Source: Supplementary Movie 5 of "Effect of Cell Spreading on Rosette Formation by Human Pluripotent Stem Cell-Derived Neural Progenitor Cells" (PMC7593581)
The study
The authors turn human pluripotent stem cells into a sheet of neural progenitor cells over 10 days, cut the sheet with a roller tool into small, even-sized colonies, and re-plate these on Geltrex matrix. They use this to study how neural rosettes (cells arranged radially around a central lumen) form.

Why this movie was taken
It is a magnified view of the centre of a control colony shown whole in Movie 3; Movie 4 shows its edge. The cells are human induced pluripotent stem cell line 1196a, stably expressing Lifeact-GFP, which labels F-actin. Single panel, grey scale; the contrast appears inverted, so darker probably means more actin signal (not stated). Imaging began 5 h after cutting and re-plating, one frame every 5 min; the printed clock, apparently h:min, runs from 00:00 to 03:15. The bar's length is not stated for the movie; the matching figure panel's scale is 50 µm. The focal plane is not stated.

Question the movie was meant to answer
How do the actin and the shape of cells in the inner part of a colony behave over about three hours?

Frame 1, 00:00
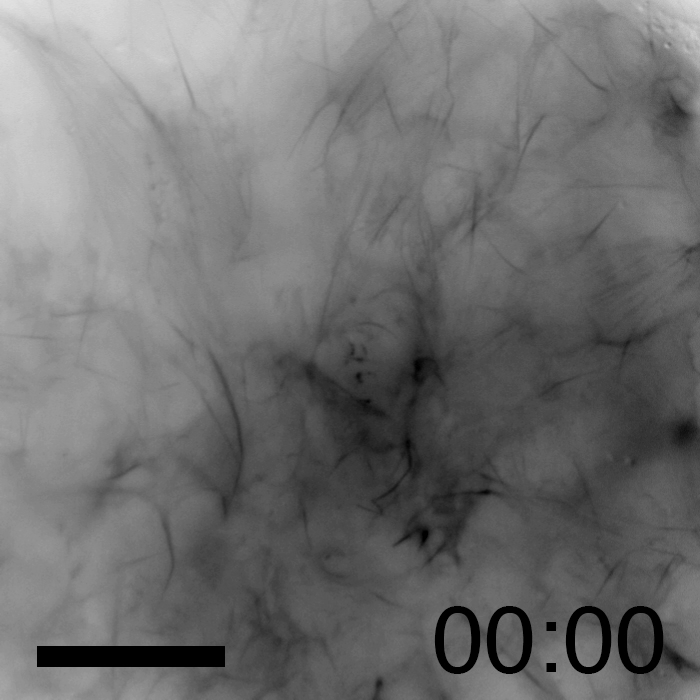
These are human neural progenitors, made from induced pluripotent cells and, five hours earlier, cut as a sheet into small colonies and re-plated on Geltrex. Lifeact-GFP reports their F-actin; the darker structures are presumably actin-rich. In neuroepithelia generally, actomyosin belts at apical junctions hold neighbours together and can constrict, whereas basal actin, anchored through integrins, drives spreading and crawling by stress fibres and protrusions. Rosette formation requires cells to gather their apical ends around a shared lumen, so the movie asks which kind of actin behaviour inner cells show after cutting has disrupted the sheet's tension and borders.

At this point the inner cells look attached and spread rather than radially organised. They carry long, gently curved bundles, probably basal stress fibres, and many short spikes pointing in different directions, which resemble filopodia or retraction fibres. The focus probably lies close to the matrix, since the protrusions that the same colony spreads at its edge are sharp at this moment in the whole-colony movie. Forked, actin-dense tips below the centre suggest protrusions working beneath neighbours. A rounded outline near the centre encloses small actin puncta, possibly endocytic or adhesive structures; its identity is uncertain. I see no clear ring of apical actin or lumen, but the cells overlap and any apical network would lie above this level, out of focus. Whether these structures are moving cannot be judged from one frame.

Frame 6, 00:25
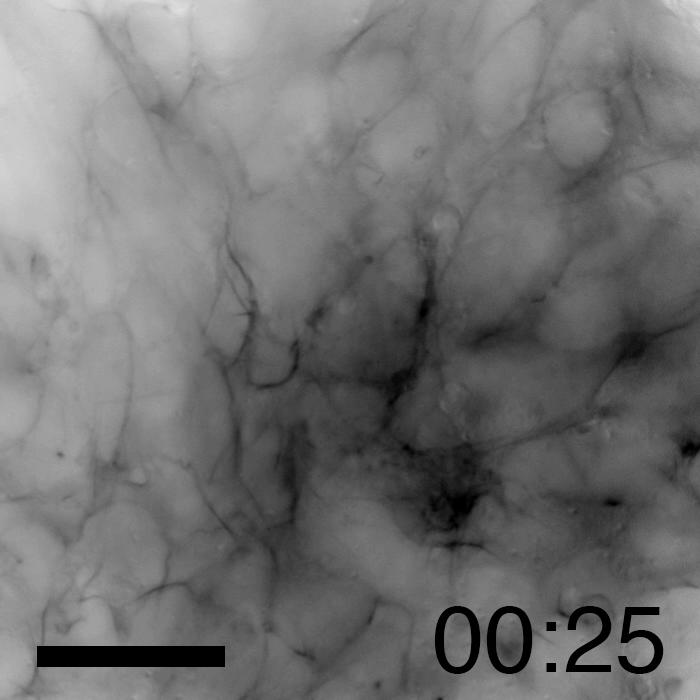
The inner cells are actively remodelling their basal actin, putting out and withdrawing protrusions within minutes. The forked tips below the centre spread into a spiky fan by 00:05, bristled until about 00:15, then condensed into a compact actin-dense patch. A second fan pushed upward near the centre by 00:10 and was gone by 00:15. It arose beside the puncta I noted earlier, which now look more like part of a protrusive front than endocytic structures. Such turnover probably reflects Arp2/3- and formin-driven assembly followed by myosin contraction as cells probe beneath their neighbours, much as cells inside migrating epithelial sheets extend hidden lamellipodia under the cell ahead (PMC8784505).

From 00:15, straight fibres and spikes give way across the field to curved cell borders around smooth cell bodies. Most of this is probably the focus rising off the matrix, because the colony's edge protrusions blur at the same time in the whole-colony movie; it is therefore not evidence that cells moved actin from substrate adhesions to junctions. The thick actin that builds along contacts right of centre is stronger than the borders around it, so cells there may really be reinforcing a contact, or the new level may simply show it. One cell toward the upper right now appears round, possibly from cortical tension or entry into mitosis; I see no radial arrangement or lumen.

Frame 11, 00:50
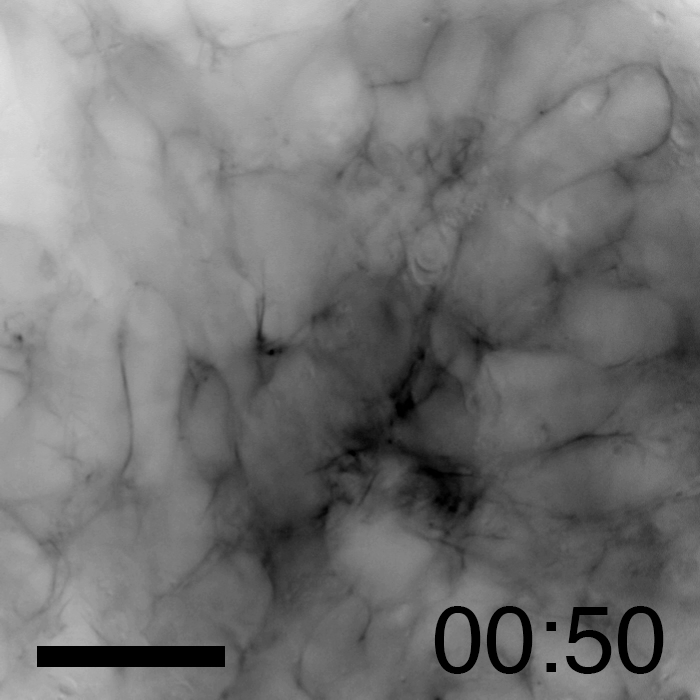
The inner cells keep remodelling contacts and protrusions, now concentrating actin where several central cells meet. Thick actin outlines one central cell from 00:30 to 00:40; the border on its right then thins while actin gathers at its lower junction, bursts into a spiky star at 00:45 and spreads into a ragged fan by 00:50. Myosin may be drawing cortical actin toward that vertex before new assembly pushes spikes between neighbours, although a protrusion entering this level from above or below could look similar. To its left, a curved contact likewise turns spiky at 00:35, then condenses into a small vertex.

The patch below persists throughout while its fringe changes, suggesting a sustained site of actin turnover. The colony's edge protrusions stay equally soft throughout this interval, so the focus has settled and these local changes are more likely remodelling than refocusing. Meanwhile neighbouring cells move apart, widening the field's tissue by about a tenth in area, so the inner cells are being carried into the spreading of the whole colony.

The round cell I noted stays round until 00:45, then its outline appears as the blunt end of an elongated cell; without a visible furrow, division is unsupported. Some borders converge on the actin-rich centre, but no lumen is evident.

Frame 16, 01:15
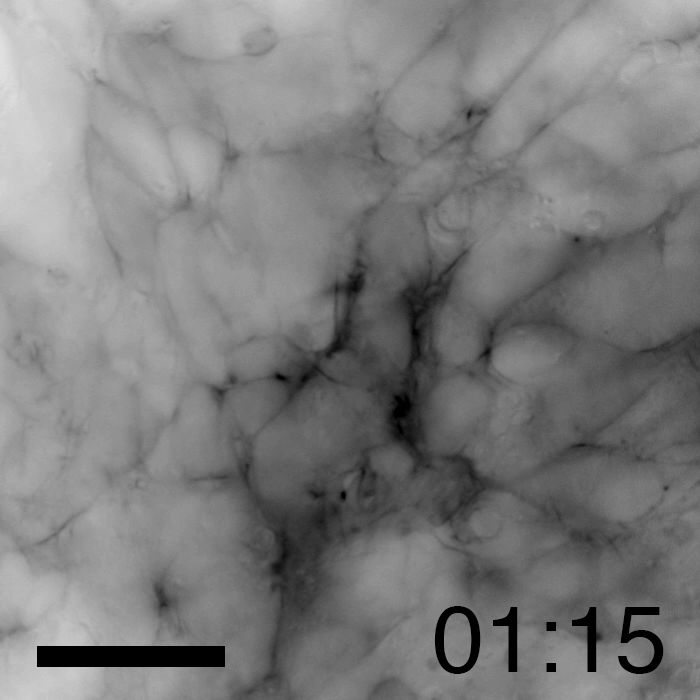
The inner cells shift much of their strongest actin from protrusions to the contacts between central neighbours. The ragged fan loses its density by 00:55, and actin along the contact above it thickens into a continuous band, heaviest around 01:00–01:05. By 01:10 the band is thinner and traces the right side of one central cell. At 01:15 it keeps a dense knot below and frays into spikes above.

The left-hand vertex persists, becoming star-shaped and then joining a line of contacts, while new parallel spikes appear at the central cell's upper left. This cell now looks narrower between its two actin-rich flanks. Myosin is probably tightening these contacts, although neighbours pushing in or a change of focus could contribute.

The lower patch fades to weak ruffles, so I was wrong to call it a sustained site. Several cells right of centre point their long axes inward, but I see no lumen, and the actin forms branching contacts rather than a ring.

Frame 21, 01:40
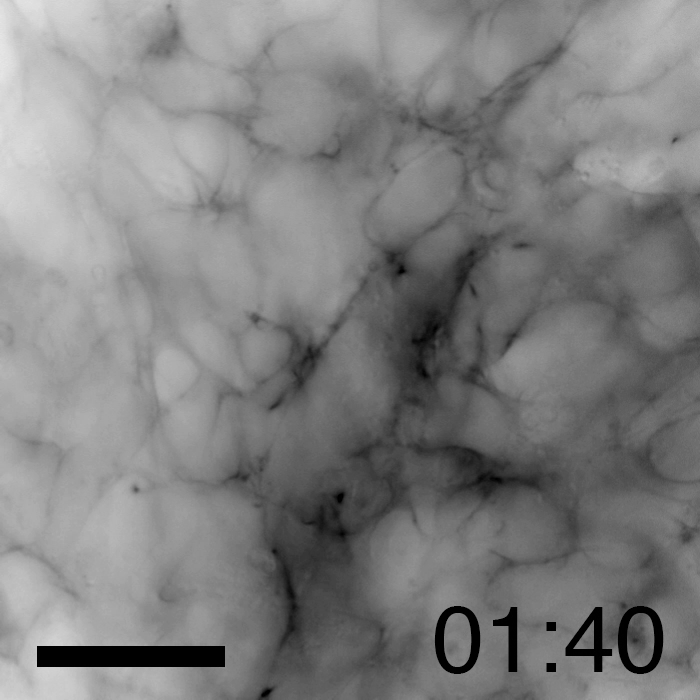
The central cells take apart one strong contact and build others, so inner junctions remain changeable rather than settling around one focus. Actin along the central cell's right flank is densest at 01:20, loosens into strands and small loops by 01:30, and leaves a shorter, diffuse patch by 01:40. Meanwhile its frayed left flank loses its spikes and straightens into an oblique cable by 01:35, as expected if myosin or the spreading tissue pulls it taut. The flanks now lie farther apart, so the narrowing I noted earlier was not lasting constriction. Outward spreading probably helps to separate them, since the tissue in the field widens by about another tenth in area.

To the right, a small oval profile enlarges into a broad cell body with a tapered inward end, where branched spikes peak at 01:25; its inner neighbour thins to a sliver by 01:35. The tapered end stays where it was while the body grows away from the centre, so the cell is spreading outward, or more of its body is coming into view, rather than wedging inward.

Below, actin gathers between neighbours from 01:30 and stays. Strong contacts thus become more dispersed, with no lumen or ring.

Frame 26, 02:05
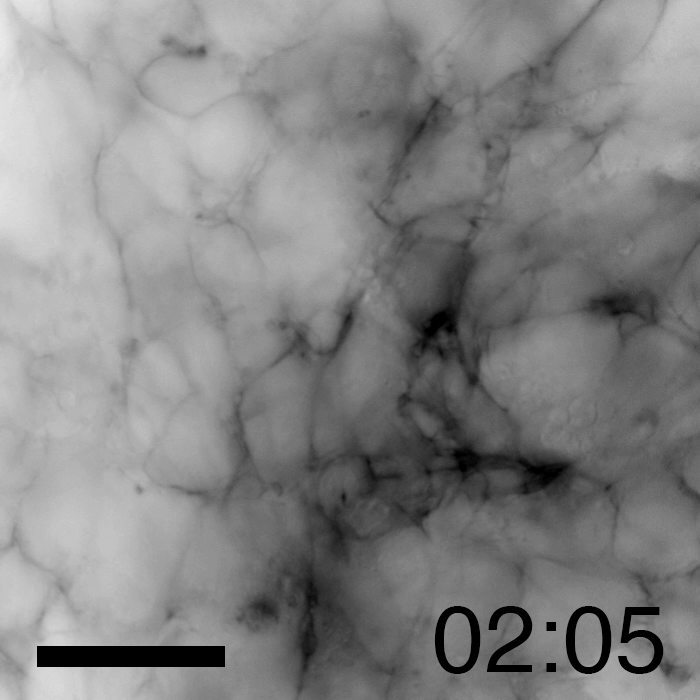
The inner cells rebuild actin at contacts they had been taking apart, which suggests repeated cycles of assembly and dispersal. The central cell's right flank thickens again by 01:50 and gathers into a dense knot by 01:55–02:05, so its loosening earlier was a lull rather than loss of the contact. Actin between the lower neighbours also builds from 01:45, splays into strands at 02:00, then forms a band with two dense nodes, plausibly a network bundled by myosin.

The opposite flank goes the other way: its taut cable bends and largely disappears above by 02:00, leaving a short hook, as if tension were lost there. A new border now separates the central cell from a neighbour on its left; that cell probably came into view from another level, since I see no rounding or furrow. The broad cell on the right blunts its tapered end and keeps widening while its inner edge holds its place, so it is probably flattening as the tissue around it spreads.

A small actin loop takes shape beside the lower contact by 01:50 and stretches by 02:00, more like a membrane fold or cell sliver than a rosette lumen.

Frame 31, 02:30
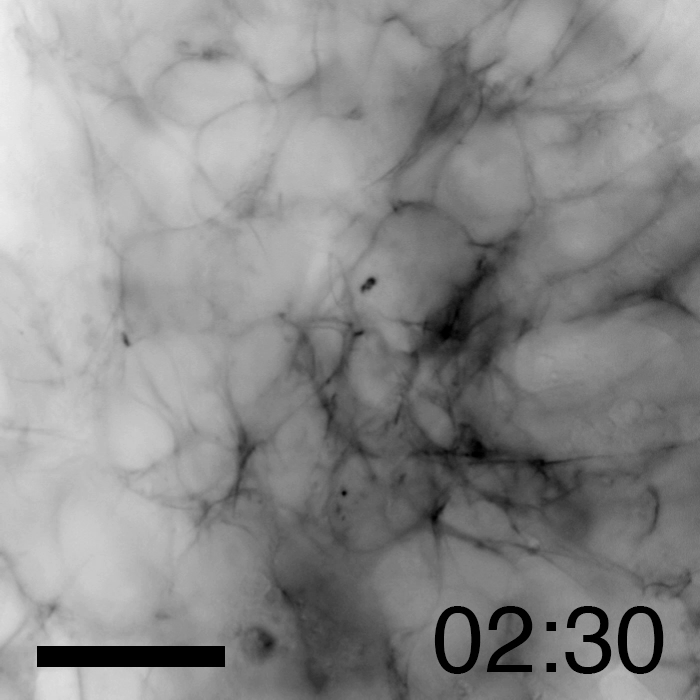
The inner cells gather actin densely at one contact, then let it spread out again; tension could be doing this, but the actin signal does not report it. The right-flank knot thickens into a dense wedge at 02:20, under an angular cell just above; by 02:25 it breaks into two clumps, and by 02:30 it splays into strands. Meanwhile that cell becomes smoothly rounded. Mitotic rounding is possible, but relaxed tension or a change in the cell's height fits too. A compact, strongly labelled spot appears over it at 02:25 and is two-lobed by 02:30; I cannot identify it.

The lower band thins into long, straight cables, as if myosin were aligning its filaments under tension. Beneath it a new node appears at 02:20, and strands radiate from it by 02:30. The left-flank hook straightens into a rod, then gives way to branching strands.

I dismissed the small loop too quickly: it persists as an oval whose actin rim is strongest at 02:10–02:15. Yet the rim weakens and no cells align radially around it, so a lumen remains unsupported.

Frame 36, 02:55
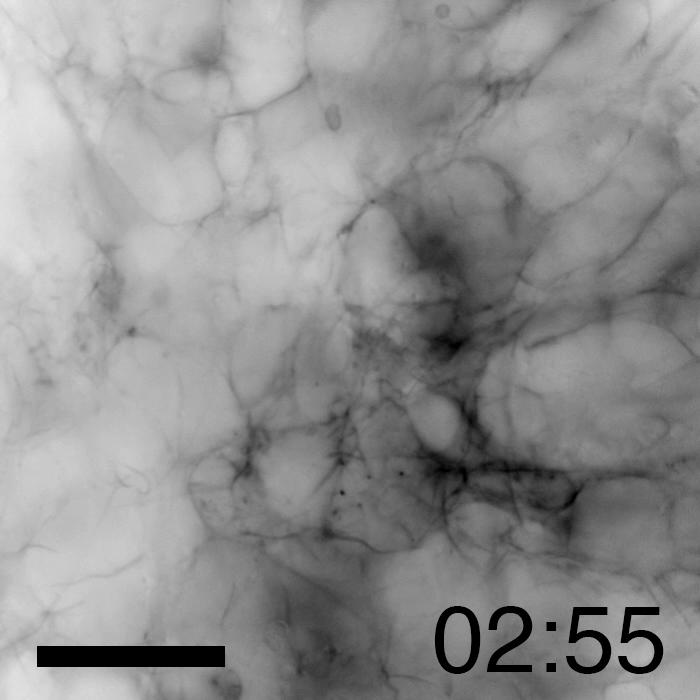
The inner cells again condense actin at the right-flank contact and disperse it, this time with nearby cell shapes changing in step. Its strands regather by 02:35, branch toward the cell above by 02:40 and condense at 02:45 into a compact triangular node with straight extensions. That upper cell's lower border straightens, and its profile narrows to a lens by 02:45–02:50, as expected if myosin pulls on shared junctions, though a shift in the cell's height could also narrow it. The node then disperses into ragged strands, and by 02:55 only a smaller patch and diffuse actin remain, while the lens gives way to a broader, fainter outline.

The rounded cell below loses its smooth contour by 02:35, making mitotic rounding unlikely; its two-lobed spot also vanishes.

The oval persists, lengthens until 02:50, then shortens, with dense actin against its right neighbour. It could be a cell profile squeezed between neighbours. Actin also gathers on both sides of a cell to its left, but these contacts form a branching network, without radial cells around a lumen.

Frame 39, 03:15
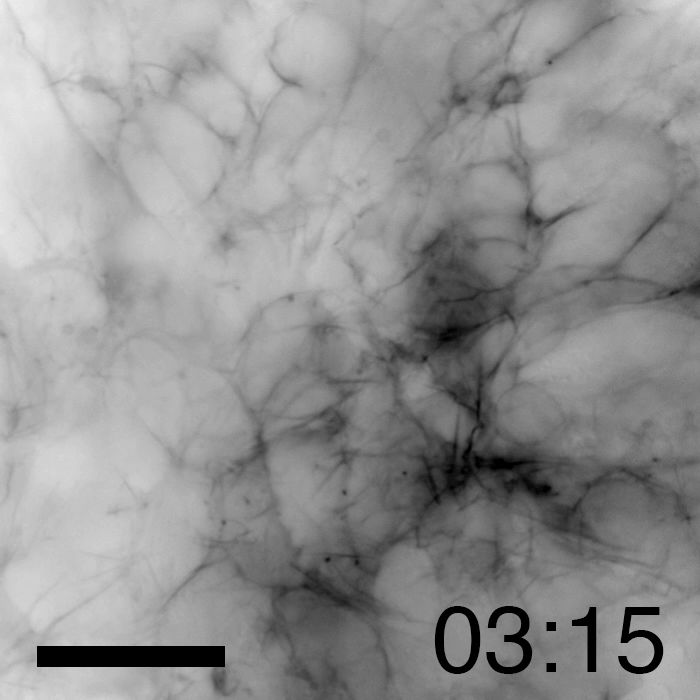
The inner cells gather and disperse actin once more at the right-flank contact while the tissue goes on spreading slowly. The contact's residual patch grows into a branched star by 03:00 and condenses into a triangular node by 03:05, beside a second star-shaped vertex. By 03:15, after a ten-minute gap in which the steps were not recorded, it has flattened into an oblique streak. Myosin probably gathers this actin before the network yields or is remodelled.

Below, straight fibres beside the oval converge on a dense node at 03:05, when another compact node stands out farther along the lower contact; by 03:15 that second node is gone and one fibre is kinked, as a cable might buckle when tension drops. The oval narrows and then loses its closed outline, favouring a squeezed cell profile over a lumen. Farther up, a forked vertex strengthens where several borders meet, and an actin patch near the upper right now encloses a tiny loop of unknown identity.

Over three hours, then, inner cells repeatedly concentrate actin at changing contacts and put out protrusions while they spread: their outward displacements add up to about a doubling of tissue area. As the cells spread, the haze of overlapping signal falls by about a quarter, as expected if they flatten and overlap less. I see no stable apical ring or radial rosette, and the centre shows no net constriction, though apical events could lie outside this focal plane.

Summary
Neural progenitors use cortical and junctional actin, presumably pulled by myosin, to hold and deform their neighbours, and use protrusions and substrate-linked fibres to spread and probe. Rosettes require apical actin to gather around a shared lumen.

At 00:00, with the focus close to the matrix, inner cells showed long curved bundles, spikes and forked protrusions. From 00:15 to 00:25 cell borders replaced them across the field, mostly because the focus rose, since the colony's edge protrusions blurred at the same time in the whole-colony movie. The focus then held, and actin gathered at central contacts by 00:50. From 00:55 to 01:15, actin thickened along contacts flanking a central cell, which narrowed; by 01:40 the flanks had moved apart.

Actin around the right-flank contact then repeatedly gathered and dispersed, with dense states at 01:50–02:05, 02:20, 02:45 and 03:00–03:05. Nearby cells sometimes rounded, narrowed or broadened in step. Contacts below formed bands, cables and nodes. Throughout, the inner tissue spread to roughly twice its area, as the whole colony grew about 1.7- to 1.9-fold. Whether the same cells and junctions were followed throughout is uncertain.

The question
Inner cells do two things at once. They remodel actin among protrusions, contacts, cables and nodes within 5–20 minutes, with reversible changes of outline (01:15–01:40, 02:20–02:30, 02:45–03:15). They also spread: neighbours move apart by about a tenth in area per 25 minutes for most of the movie, slowing near the end, and overlapping haze thins by a quarter while the colony's total signal rises, which argues against bleaching. So spreading is not confined to the edge, and the centre does not constrict overall.

I see no lasting apical constriction, stable ring or radial rosette. The plane lies near the basal side at first and a little higher afterwards, so apical behaviour is not tested. The age also matters: in a separate control colony (Movie 2), the apical marker PODXL-GFP is still broad five hours after cutting and breaks into marked foci only about eight hours after, when this movie ends.

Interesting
First, actin gathers repeatedly near the right-flank contact. This could be pulsed contractility without a ratchet to hold each gain; in other epithelia, pulses without that stabilisation relax again (PMC7403717). I am confident that it recurs, but not that it is rhythmic: peaks about 20–25 minutes apart are only four or five frames apart, other parts of the field fluctuate as much, and the node shifts by up to about a quarter of the scale bar between peaks. Faster volumetric imaging with a myosin reporter, ROCK inhibition and laser cutting would test it.

Second, one dense punctum in the lower central region stays almost fixed from 00:55 to 03:15 while the tissue spreads around it and its actin turns over. It may be stuck to the matrix, as debris or as an adhesive structure; I am confident that it stays put, but not of its identity. The two-lobed spot at 02:30, by contrast, lasts only minutes. Co-imaging adhesion and endocytic markers in three dimensions would separate these.

Third, an actin patch near the upper right, present from about 02:55, encloses a small loop at 03:15, where strands meet. It might be a constricted apical surface, a membrane fold or a narrow cell section; confidence is low, as the loop is seen in one frame. ZO-1 or PODXL labelling with z-stacks, followed for longer, would show whether it opens into a lumen.

